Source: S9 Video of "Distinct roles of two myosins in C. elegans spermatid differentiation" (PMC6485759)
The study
The authors dissect spermatocytes from C. elegans males, culture them on slides and film them through meiosis and spermatid differentiation, when haploid spermatids shed unneeded contents into a residual body. They use mutants, drugs and fluorescent markers to test what myosin II (heavy chain NMY-2) and myosin VI (SPE-15) do.

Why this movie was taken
To follow myosin VI when myosin II is not working. It starts with two connected secondary spermatocytes from an nmy-2(ne3409);him-5(e1490) male; ne3409 is temperature-sensitive and filming is at the nonpermissive 25°C. The him-5 background supplies males and is the study's control. Green is GFP::SPE-15, tagged at the endogenous gene. Three panels show the same field: green fluorescence (left), transmitted light, apparently DIC (middle), and apparently their overlay (right), though green is not visible there in the first frame. Spinning-disk confocal, one image every 20 s for about 52 min, with printed clock; focus could be adjusted by hand. Scale bar 5 µm.

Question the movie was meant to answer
Without working NMY-2, where is SPE-15 over time, and what happens to the shape of the cells?

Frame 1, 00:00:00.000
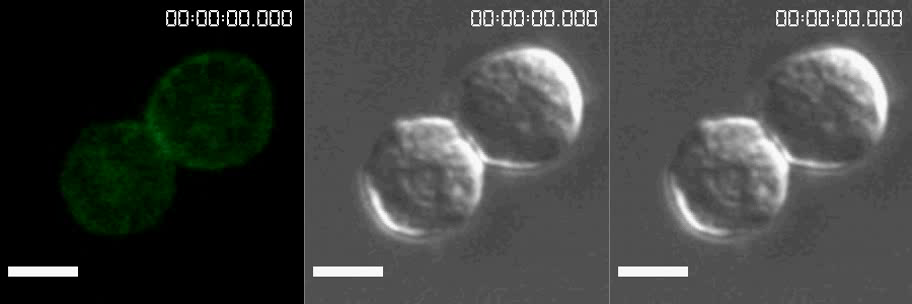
These two cells are sister secondary spermatocytes, still joined after meiosis I and each due to divide once more into haploid spermatids. In this study's control movies each cell first pinches across its middle, and the stalk between the two half-cells then widens into a residual body. Myosin II (NMY-2) is thought to drive this incomplete furrow and power residual-body growth, while SPE-15 forms an actin ring that later constricts the spermatid–residual body boundary (PMC8021524). Mitochondria and Golgi-derived organelles stay with the spermatid, while actin, tubulin and ribosomes are discarded, and loss of either myosin impairs this sorting. Filming at 25°C, where the *nmy-2* allele fails, asks whether SPE-15 can still polarize, and how the cells divide, without myosin II.

At the start, neither cell has polarized, furrowed or budded. Both are rounded, about 8 µm across, and meet at a narrow contact. GFP::SPE-15 is weak and spread through both cytoplasms, slightly stronger along the cortex, especially where the cells meet. Overlap of two cortices could account for that extra signal, but so could the old meiosis I bridge, which is rich in actin in the control. The transmitted-light view shows granular cytoplasm, probably organelles, and a faint rounded structure in one cell that might be the nuclear or spindle region. The exact meiotic stage cannot be read without a chromosome marker.

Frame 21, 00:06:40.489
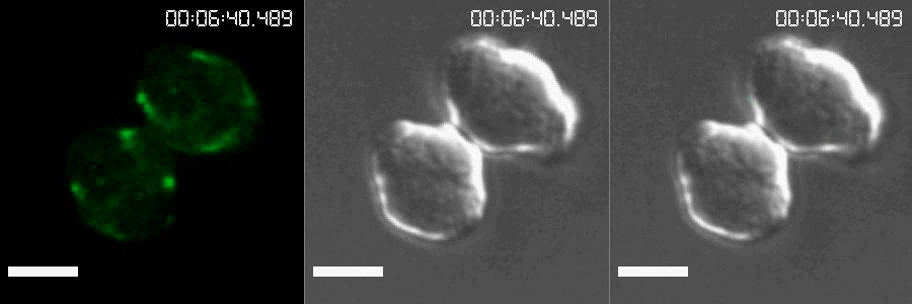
SPE-15 moves onto the cortex and gathers into clusters even though myosin II should be disabled, so this recruitment probably does not need full NMY-2 activity; control cells also form a SPE-15 rim at this stage. GFP::SPE-15 first forms a fairly even rim, clearest in one cell by about 2:20. It breaks into patches from about 5:00 and is concentrated by 6:40 in bright foci and short arcs at several cortical sites in both cells, while signal inside the cells remains low. The likely cause is binding to cortical actin that is itself remodelling and bunching, though actin is not labelled. The clusters are scattered, so SPE-15 has not yet polarized toward a single residual-body region.

Both cells meanwhile lose their round shape, becoming oval by about 4:20 and then angular. From about 6:20 one cell dents toward its ends while its middle stays widest. Elongation fits anaphase II spindle lengthening, but chromosomes are not visible. In the control, elongated cells instead begin to pinch across the middle. Neither cell here shows that central furrow, as expected if NMY-2 normally drives it, nor a clear spermatid bud. The off-centre dents could reflect residual NMY-2 activity or uneven cortical tension.

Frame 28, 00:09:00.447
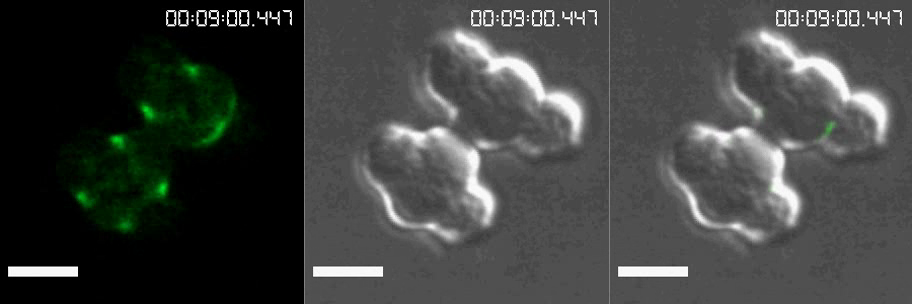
Both cells begin to bud at two sites each instead of furrowing across the middle, and SPE-15 sits at the new boundaries. In the upper cell, the indentation at one end is definite by about 7:20 and a second waist is clear by 8:20, leaving a bulging middle between two end lobes. The sister cell follows, becoming lobed by 8:00 to 8:20, and the notches in both then deepen gradually. In this study's control the middle is the narrowest part at this stage, and it widens only later into a residual body. Without working NMY-2, the central furrow is missing and the cell body itself probably becomes the residual body.

GFP::SPE-15 sits at these notches: two foci and a broad arc mark the upper cell's waists, and four foci match the sister's indentations. At the waist marked by paired foci, the upper cell's pair is about 1 µm closer by 9:00 than at 6:40, so that neck is already narrowing. The upper cell's lobes carry only about a third of its body signal. In the control, SPE-15 still lines the spermatid poles several minutes after furrowing starts, so here it clears the future spermatids unusually early. The earlier clusters therefore now look less randomly scattered: they probably foreshadowed bud boundaries.

SPE-15 may be constricting or organizing actin there, but residual NMY-2 could still pinch the cortex, and pressure could push lobes outward between stiffer sites. No lobe has separated, and without chromosome or organelle markers their identity as spermatid buds is unproven.

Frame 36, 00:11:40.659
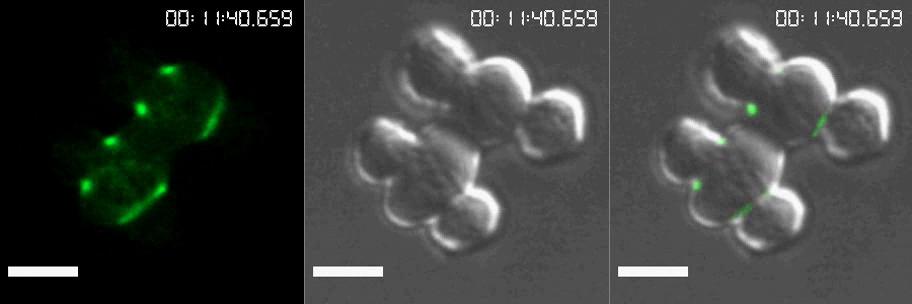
Both cells advance their budding, each now a central body with two rounded end lobes, so deep constriction proceeds despite the *nmy-2* mutation. The clefts deepen steadily, and the lobes swell toward spheres, probably as cortical tension rounds them beyond narrowing necks. On one neck of each cell, paired SPE-15 foci draw about a quarter closer together, consistent with an optical section through a tightening ring.

At the sister cell's other neck, SPE-15 fills the gap between two foci from about 9:20, becoming a nearly straight line by 11:40 without the ends closing in. The upper cell's arc likewise flattens. SPE-15 may be spreading across the bud–body boundary with actin, although a tilted ring or focus change could also produce a line. Diffuse SPE-15 remains in the central bodies while the lobes stay dark, strengthening their reading as residual-body regions.

The border between the two central bodies fades, suggesting tighter apposition or a widening bridge; fusion is unproven. No lobe has clearly detached.

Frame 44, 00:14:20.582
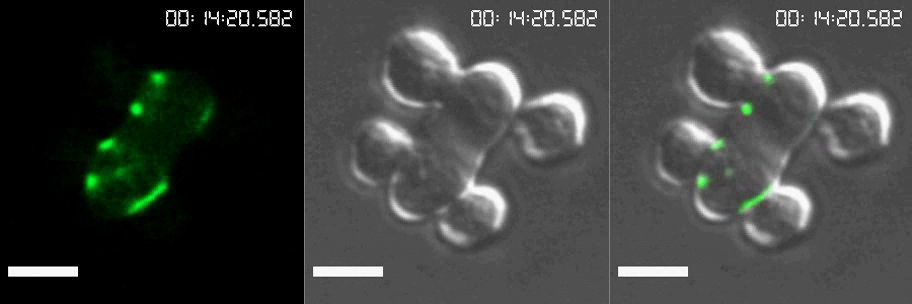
The two central bodies are joining into one shared residual-body region while the buds keep narrowing. The border between the bodies disappears and their outline on one side smooths from a notch into a continuous curve by about 14:00, with diffuse SPE-15 running through both. This favours a widening cytoplasmic bridge over tighter apposition, though a tracer would be needed to prove mixing.

The paired SPE-15 foci at one neck of each cell draw roughly a fifth closer, as expected for tightening rings, whether through residual NMY-2 or actin remodelling. The sister's line now shortens slightly too and stays bright. In contrast, the upper cell's arc dwindles from about 12:40 and is nearly gone by 14:20, as its lobe holds only a slender contact. SPE-15 may leave once that neck has narrowed, but a focus shift could also hide it.

In the sister's central body, SPE-15 forms transient internal patches and strands, possibly on actin being gathered there. The lobes remain dark, so SPE-15 is still partitioned to the residual-body side. No detachment is certain.

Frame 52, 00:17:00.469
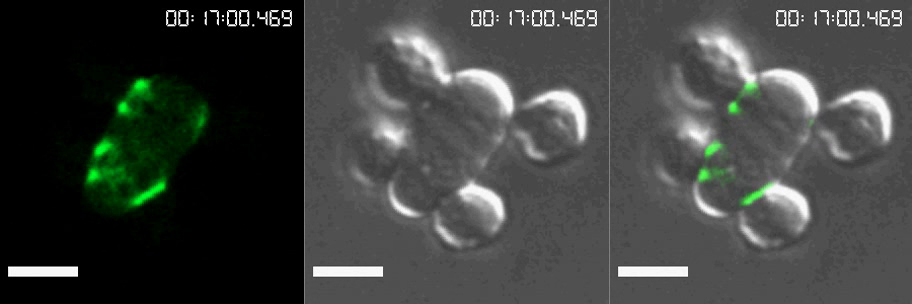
The two central bodies finish merging into one capsule-shaped residual-body region while the four buds stay attached. The remaining concave side straightens by about 15:20 and bulges slightly by 17:00, as cortical tension would do to a continuous cytoplasm. Diffuse SPE-15 fills the whole region and the buds stay dark, so the partition holds despite the *nmy-2* mutation.

The paired SPE-15 foci at one neck of each cell keep closing, from about 2.7 to 2.0 µm apart in the upper cell. At 16:00 two buds blur as the focus changes, and the sister's pair steps about 0.4 µm nearer, so that step is probably optical. The upper cell's pair shows no such step, and both pairs continue to close within the new plane up to 17:00, which supports real constriction of the necks. The new plane also reveals a thin SPE-15 strand joining the upper cell's foci, as expected if they belong to one ring or sheet at the neck. In the sister, SPE-15 strands extend inward from its paired foci, perhaps along actin.

The upper cell's fading arc partly reappears with refocusing, so its earlier loss was at least partly optical, weakening the idea that SPE-15 had left that neck.

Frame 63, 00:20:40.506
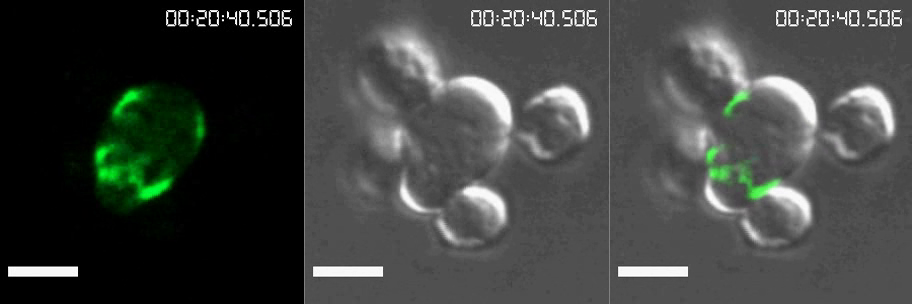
The merged residual-body region rounds up, and SPE-15 reorganizes from separate neck foci into continuous structures. The capsule shortens and its formerly straight flank bulges, so its outline is nearly oval by 20:40, as expected if cortical tension is minimizing the surface of one shared cytoplasm.

At the upper cell's neck, the SPE-15 strand thickens steadily until the two foci blend into one curved band, supporting a sheet or ring across the bud–body boundary. In the sister, SPE-15 strands grow inward from about 18:20 and reach the bright line at the other neck by 20:40, forming an irregular network between two bud boundaries. SPE-15 is probably gathering on, or helping to bundle, actin inside the residual body; actin is unlabelled, and slight focus drift could contribute.

The buds remain dark, so partitioning still holds without full NMY-2 function. The upper cell's slender-necked bud now sits slightly farther from the body, but release is not certain.

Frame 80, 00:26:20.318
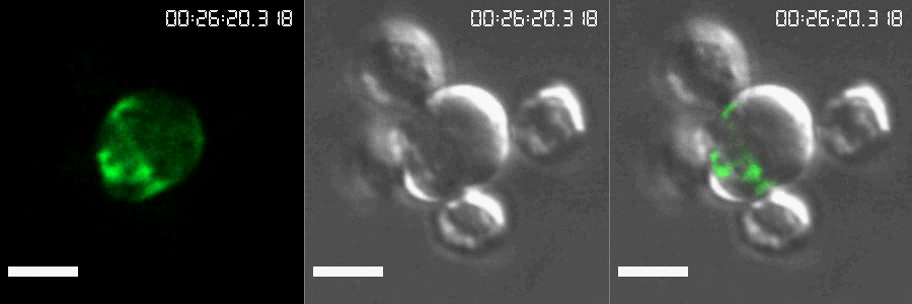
SPE-15 shifts from the bud necks toward the interior of the residual body as the necks narrow. The sister cell's bright line shortens and dims gradually, and by 26:20 its bud has moved slightly outward, joined by what looks like a small stalk instead of a broad contact. This supports the line marking a closing bud–body boundary, with SPE-15 leaving or spreading as the neck shrinks. The arc beside the slender-necked bud also weakens clearly, and the upper cell's curved band only slightly.

Meanwhile the internal SPE-15 patches persist and become clumpier, and weaker signal spreads deeper into the body by 25:20 to 26:20, when a faint strand runs from the upper band toward the sister's clumps. SPE-15 is probably following actin being drawn in from the boundaries. Focus drift could dim the neck signal, but bleaching alone cannot, since the interior brightens while the lines fade.

The residual body goes from oval to nearly round, as expected from cortical tension acting on one shared cytoplasm. The buds remain dark, so SPE-15 partitioning still holds despite the *nmy-2* mutation. The slender-necked bud stays close by without a clear tether at the end, but its release is unproven.

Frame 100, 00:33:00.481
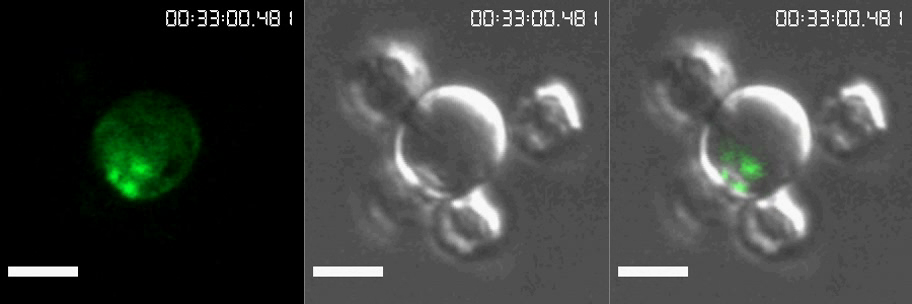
SPE-15 leaves three of the four bud boundaries and stays gathered near the fourth, inside the now round residual body. The upper cell's curved band collapses quickly between 27:00 and 28:00 and is near interior level by about 30:00. The sister's line and the arc beside the slender-necked bud fade more slowly, until about 31:00 to 32:00. The clump that began at the neck of the sister's out-of-focus bud never dims as far and from about 29:40 slides along the cortex toward the lower bud, while the neighbouring network compacts into a few clumps. Bleaching alone therefore does not explain the losses. SPE-15 has probably been released from closing necks, with the rest bound to bundled or collapsing actin, though focus drift may contribute. In this study's control SPE-15 stays in bright caps at the boundaries for more than 30 min, so release is quicker here; missing NMY-2, temperature or earlier closure could explain it.

As its band fades, the upper bud swings about 2 to 3 µm toward the sister's bud at 28:20 and is back within about a minute, so it probably hangs on a thin, flexible connection. The residual body's flank beside the sister's blurred bud becomes a smooth arc by 30:40 to 32:00, as cortical tension would round it; this bud stays out of focus, so its detachment is unproven. The upper and lower buds still touch the body at narrow contacts. All in-focus buds stay dark, so SPE-15 remains partitioned despite the *nmy-2* mutation.

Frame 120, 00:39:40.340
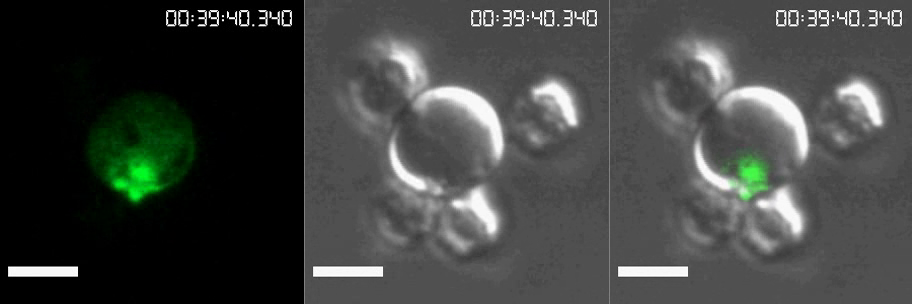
SPE-15 gathers its scattered clumps into one main aggregate against the residual body's cortex, near the two sister-cell buds. Its cortical part traces back to the neck of the sister's out-of-focus bud and keeps moving along the cortex toward the lower bud until about 38:00. The interior clump links to the cortical foci from about 34:00 to 35:00 and forms a nearly continuous mass by 37:20, which then tightens. By the end its outermost part makes a small point at the body's edge, perhaps where it pulls on or pushes the cortex, or where the edge fits between the two buds. SPE-15 is probably riding on collapsing or crosslinked actin, which is unlabelled; its gathering suggests that full NMY-2 activity is not needed for this compaction.

The sister's out-of-focus bud travels the same way as the aggregate and returns to better focus beside it. The two may therefore remain linked at that bud's boundary, or the body may have rolled slightly, although its upper bud hardly moves.

Weaker SPE-15 still fills the round body, apart from a dark patch under the cortex near the lower bud, present throughout, and another that emerges late, perhaps organelles or vacuoles excluding it. The buds remain dark, and those touching the body cannot be called released.

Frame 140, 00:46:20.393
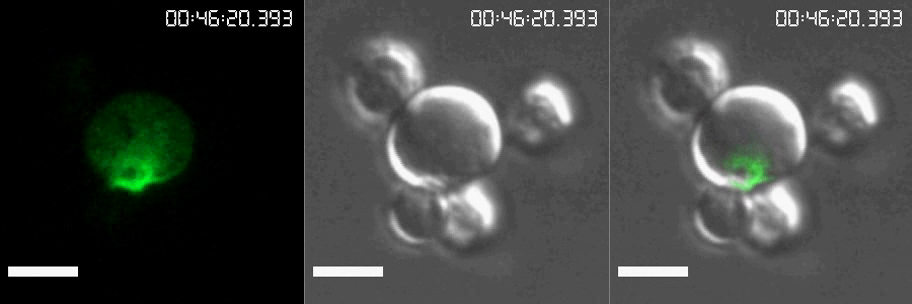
SPE-15 stays gathered at one pole of the residual body, beside the sister-cell buds, but its compact aggregate loosens into a more open structure. The dense core disperses between about 40:40 and 42:00, leaving a bright band along the cortex with weaker strands reaching inward. The small point at the body's edge flattens over the same time, so any local pull or push there has probably relaxed. A darker gap appears within the mass around 43:00 to 44:00, and by 46:20 SPE-15 loops around it. The underlying actin may be loosening, or wrapping an organelle or vacuole that excludes SPE-15, though a focus change could also reveal a hollow centre. The previous note's compaction was therefore not a stable end state.

The residual body keeps its round shape and size, and diffuse SPE-15 remains inside it. The buds stay dark, so partitioning holds despite the *nmy-2* mutation. The sister's blurred bud sharpens into a rounded cell, mainly through focus. The bud on the far side sits clear of the body with no visible tether, so it is probably released; the other three still touch it.

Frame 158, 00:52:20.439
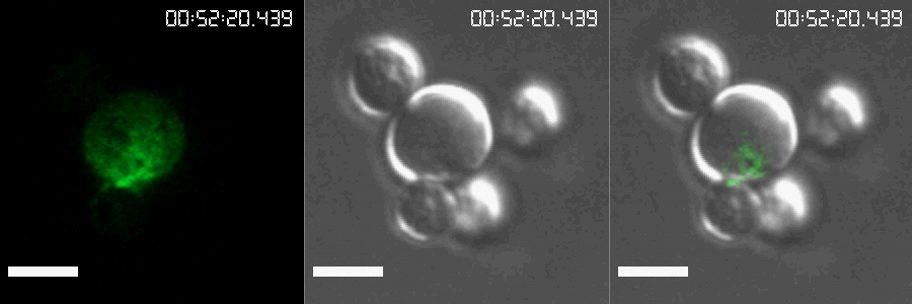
SPE-15 first brightens again within its cortical cap, then disperses into a looser meshwork inside the residual body. Until about 49:00 the bright mass regains much of its earlier extent, so the loosening is not one steady process. The small gap it looped around persists until about 50:20 and is then lost in the patchy meshwork, so an organelle or vacuole excluding SPE-15 remains possible. The cortical band follows the face of the body that touches the sister's refocused bud, and from about 48:00 thin SPE-15 extensions run a short way along that bud's flank. A shallow point returns between the two sister-cell buds until about 50:20, perhaps because the edge is moulded between them. From about 50:20 the cortical band dims and breaks up, leaving small foci and patchy strands reaching inward by 52:20. The unlabelled actin is probably disassembling or losing its crosslinks, although a focus shift, which sharpens two buds, could contribute.

The residual body stays round; its slight apparent narrowing may also reflect focus. SPE-15 remains mostly inside it and the buds stay nearly dark, so by the end SPE-15 has been partitioned and the cells have budded deeply despite the *nmy-2* mutation. Three buds still touch the body, so their complete release remains unproven, and residual NMY-2 activity cannot be excluded.

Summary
Normally a secondary spermatocyte pinches across its middle, and the stalk between the two half-cells widens into a residual body that keeps unneeded contents such as actin. Here two joined sister cells with disabled NMY-2 began round, with GFP::SPE-15 weak and diffuse (0:00). SPE-15 moved to the cortex by about 2:20, broke into patches from 5:00 and clustered into foci by 6:40, as the cells elongated. No central furrow formed. Instead each cell dented at two sites (6:20 to 9:00) with SPE-15 at them, and by 11:40 four dark buds flanked two SPE-15-containing centres. These centres merged into one residual body by about 17:00, which rounded up by about 28:00. SPE-15 foci closed in at the necks, built bands and an internal network by 20:40, then left three necks between 27:00 and 32:00. The rest, traceable to the fourth neck, formed a cortical aggregate at 37:00 to 39:40, loosened, partly recovered near 48:00 and became a meshwork by 52:20. This probably follows remodelling actin, which is unlabelled. One bud probably separated; three still touched the body at the end.

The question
The movie answers the descriptive question clearly. SPE-15 goes from diffuse (0:00) to cortical foci (6:40), bud boundaries (9:00 to about 27:00) and the residual-body interior, beside the sister-cell buds (33:00 to 52:20), while buds stay dark. The cells skip the central furrow, bud deeply at two sites each (11:40) and share one rounded residual body (33:00).

Compared with the control GFP::SPE-15 movie, SPE-15 still reaches the spermatid–residual body boundary without full NMY-2 activity. What changes is the route: control cells furrow centrally, keep SPE-15 on the spermatid poles for several minutes, then hold it at the boundaries for more than 30 min. NMY-2 therefore seems needed for the central furrow, but not for SPE-15 targeting or budding. SPE-15 could drive the buds: it is thought to form the constricting actin ring (PMC8021524), and the study reports that differentiation is blocked when both myosins are lost. This movie alone does not prove that, because residual NMY-2 activity is possible, temperature may affect timing and focus changes obscure necks. Whether organelles sort correctly or all spermatids are released remains unanswered.

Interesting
1. *SPE-15 clusters slightly precede the dents.* Patches appear by about 5:00, dents from 6:20, and foci end up at bud boundaries. They could mark or build those sites. I am moderately sure of the order, less of the cause. Test by tracking foci in 3D with an actin marker and by locally ablating them.

2. *The cell body becomes the residual body directly.* With no central furrow, buds emerge from a middle that was always widest, and the two middles merge (11:40 to 17:00). I am fairly sure of the shape difference. Merging itself is not a mutant effect, since it also occurs in controls. Test with a membrane marker and photoactivated cytoplasmic tracer in control and mutant cells at 25°C.

3. *SPE-15 leaves the boundaries early (27:00 to 32:00).* NMY-2 may help hold it there, or the necks may close sooner. I am moderately sure of the difference from one control, less of the cause. Test with z-stacks of SPE-15 and actin, photobleaching recovery, and a temperature-matched control.

